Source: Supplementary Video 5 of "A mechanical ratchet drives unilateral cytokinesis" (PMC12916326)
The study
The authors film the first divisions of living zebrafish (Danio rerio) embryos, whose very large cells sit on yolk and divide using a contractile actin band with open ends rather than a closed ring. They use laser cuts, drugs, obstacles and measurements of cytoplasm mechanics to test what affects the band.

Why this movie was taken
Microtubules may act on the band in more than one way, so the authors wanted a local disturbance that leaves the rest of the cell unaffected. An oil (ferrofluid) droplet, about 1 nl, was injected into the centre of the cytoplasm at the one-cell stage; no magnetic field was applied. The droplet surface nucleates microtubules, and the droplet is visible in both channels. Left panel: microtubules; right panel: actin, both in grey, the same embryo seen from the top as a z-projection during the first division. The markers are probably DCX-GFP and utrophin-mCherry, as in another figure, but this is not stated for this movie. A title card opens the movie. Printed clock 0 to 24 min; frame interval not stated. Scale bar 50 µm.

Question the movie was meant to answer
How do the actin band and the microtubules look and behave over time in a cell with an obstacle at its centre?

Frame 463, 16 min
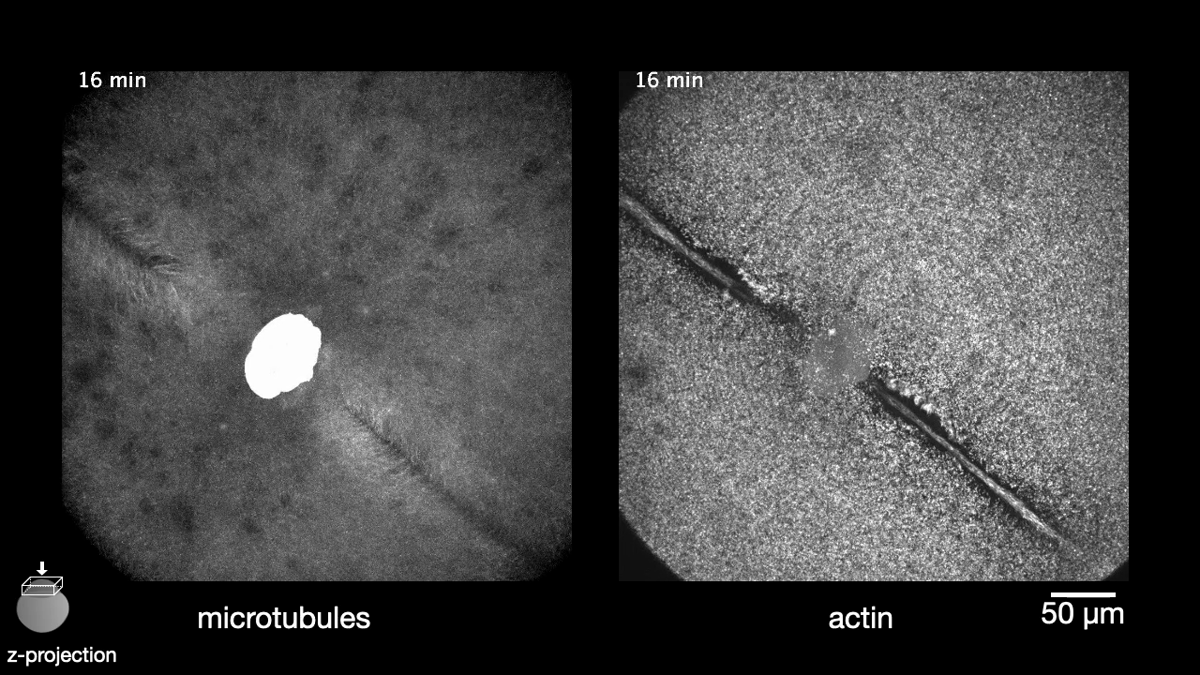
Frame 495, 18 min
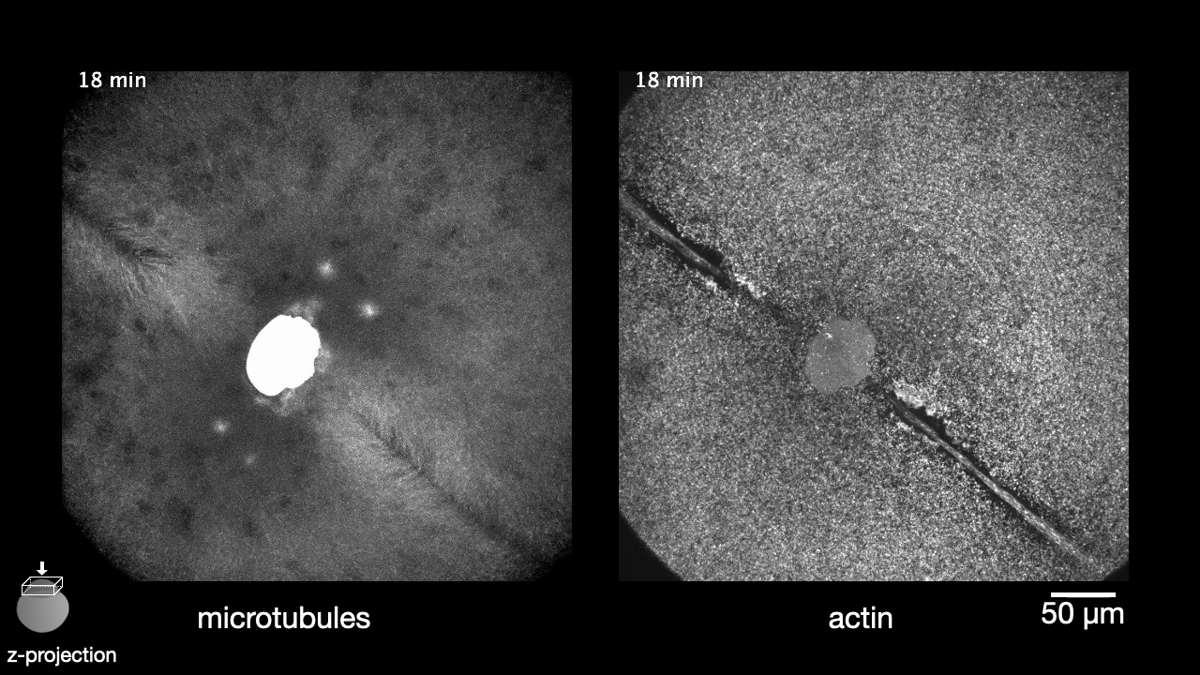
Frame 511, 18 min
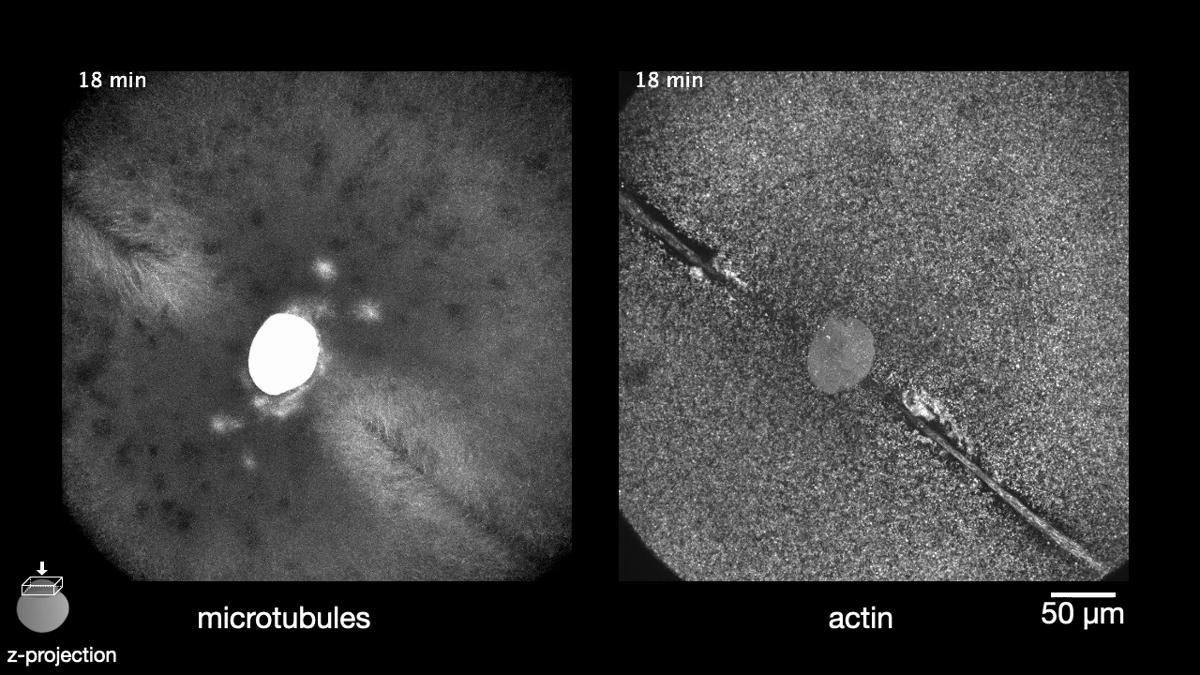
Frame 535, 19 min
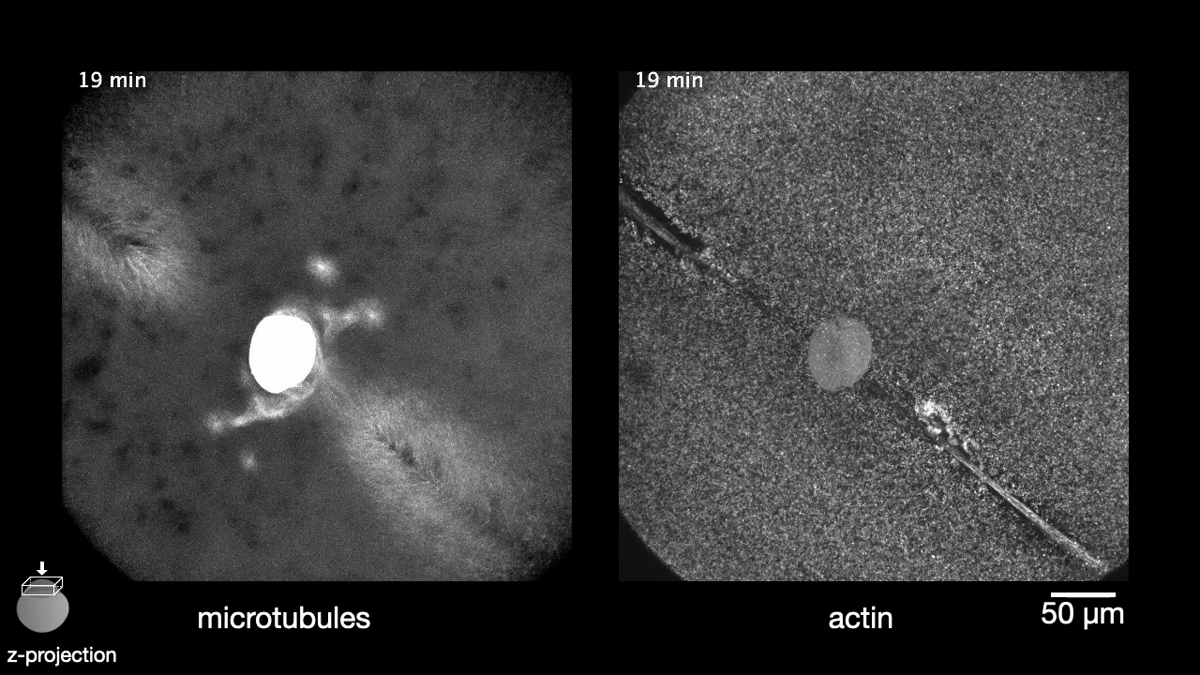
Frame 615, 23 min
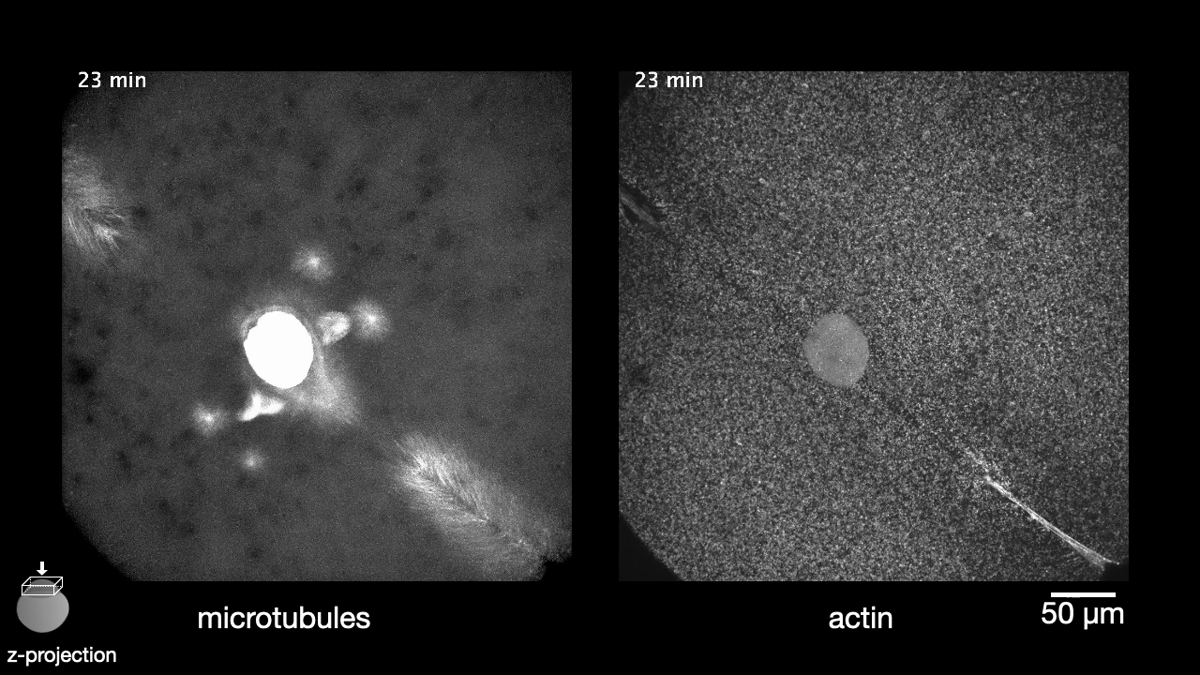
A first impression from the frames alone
Loss of asters and dimming of cortical actin spread together from the centre, leaving furrow arrays as islands. Seen: at 17 to 19 min a zone around the oil loses aster microtubules, and cortical actin dims in the same order, the actin step moving at roughly 60 to 70 µm/min. The feathered arrays stay bright inside the cleared zone. Established: mitotic entry can spread as a wave in large eggs and extracts. Inference: one wave may weaken the bulk cytoplasm and cortex at once, so both supports for the band ends fall together, while furrow microtubules are locally protected. This makes cortex weakening a rival to microtubule loss as the trigger of retreat.

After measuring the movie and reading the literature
Mitotic wave clears microtubules and cortical actin together
In one fish egg re-entering mitosis, a wave starting at two spots beside the oil drop removes the microtubule asters and dims the surface actin at about 50-65 µm per minute; the authors already mention both waves, and whether the actin loss helps the contractile band retreat stays open.

First, what is missing: there is no Cdk1 sensor, nuclear label or z-stack, and the joint front was measured in one embryo. Cause is inferred.

At about 17 min this embryo re-enters mitosis: bright microtubule foci appear beside the oil, asters vanish and the speckled actin cortex dims. Both channels fall in an ordered front between about 17.4 and 20.6 min, in 356 of 441 tiles for actin and 306 for microtubules, with arrivals correlated at 0.90. The same actin test finds 0 and 35 tiles in two earlier windows. The oil's own actin-channel signal and the dark corner do not fall, so this is not scaling or lamp drift.

The front does not start at the oil. Each half of the cell, fitted alone, points to a source about 40 µm away on its own side of the furrow, where the daughter nuclei and centrosomes should be (inference). Speeds are 62-64 µm/min for actin and about 48-59 for microtubules, like mitotic waves in frog extract, 54 +- 13 µm/min, which start at nuclei.

The furrow arrays do survive inside the cleared zone. The cortical actin above them is not spared: 25-40 µm from the furrow, 29 of 29 tiles dim on schedule, while only 13 of 29 lose microtubule signal, late. In the authors' drug movie asters mostly go within about 3.5 min, cortical actin holds until about 5 min, then dims, recovers and dims again. So actin thinning does not need asters. Two of two interphase-arrested movies show no step.

Does cortex thinning trigger the band's retreat? This remains open. Against it: one of two band tips moves back before the wave arrives, and a taxol band persists while large cortical areas clear, although actin and microtubules both stay beside it. For it: in the drug movie the band slides slowly while asters are already going, and faster at 6-9 min when the cortex dims. That measurement is weak and furrow microtubules fade then too. The arrested-embryo collapse reported in the paper is poor evidence in the movie, since the band was already short. I give it 15% as main cause, 40% as contributor.

The paper already states the cortical actin wave and names this movie; its review file describes the aster wave and the furrow exception, and Fig. 2g shows a still. Added here are the map, speed, two-source origin and local separation of the two outputs. It is real but largely reported.

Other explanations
1. Cortex weakening as the trigger of band retreat: main cause about 15%, contributor about 40%. For, and against my first reading: in Video 4 the band slides slowly (0-2.3 µm/min per side) at 0.8-4.5 min although asters are mostly lost, then 3.4-9.4 µm/min at 6-9 min, when the cortex dims (2-3 image pairs per bin, correlation 0.27-0.56, weak). Furrow microtubules fade in the same window, so this does not single out actin. Against: NW tip moves before the wave (1 of 2 ends); in taxol (1 embryo) the band persists while large cortical areas clear, though actin and microtubules both remain beside it. Video 8: the paper reports prompt collapse after microtubule loss in interphase and I find only slow actin decline, but the band there was already short before activation, so it is weak evidence.
2. Actin dims because microtubules go: about 5%. Against: Video 4 and the islands (29 of 29 tiles).
3. Focus, depth, illumination, bleaching, scaling: about 4%. Against: a check, furrow arrays brighten, recovery in Video 4. Depth not fully excluded.
4. The oil is the source: about 5%. Against: half-fits; dimming occurs without oil in Video 4.

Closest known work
PMC12916326 (source, opened): states both waves and the furrow exception in words. Left as new: map, speed, two-source origin, actin dimming over intact furrow arrays.
PMC7755385 (opened), nearest other paper: Xenopus extract microtubule depolymerization waves from nuclei, 54 +- 13 µm/min. Same kind and speed; cell-free, and the passages read concern microtubules, not cortical actin.
PMC7314552 (abstract only): nuclei set the origin of mitotic waves in extract.
PMC5636809 (abstract only): Cdk1 gradient guides contraction waves in starfish oocytes; contractility rather than actin thinning.
PMC10918254 (abstract only): excitable actin waves, a different phenomenon.

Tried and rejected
Plane wave (R2 0.09-0.20) and image-centre origin (0.35-0.66); droplet source. First map script returned nothing. Microtubule array edge before 16.5 min and the NW tip after 20 min were not trackable. Video 14 colour trace unusable, Video 4 one-source fits poor. Small actin-microtubule lag not interpreted: sign depends on distance and measure. Bootstrap intervals treat tiles as independent, so are too narrow. I withdrew Video 8 as strong evidence after viewing it closely.

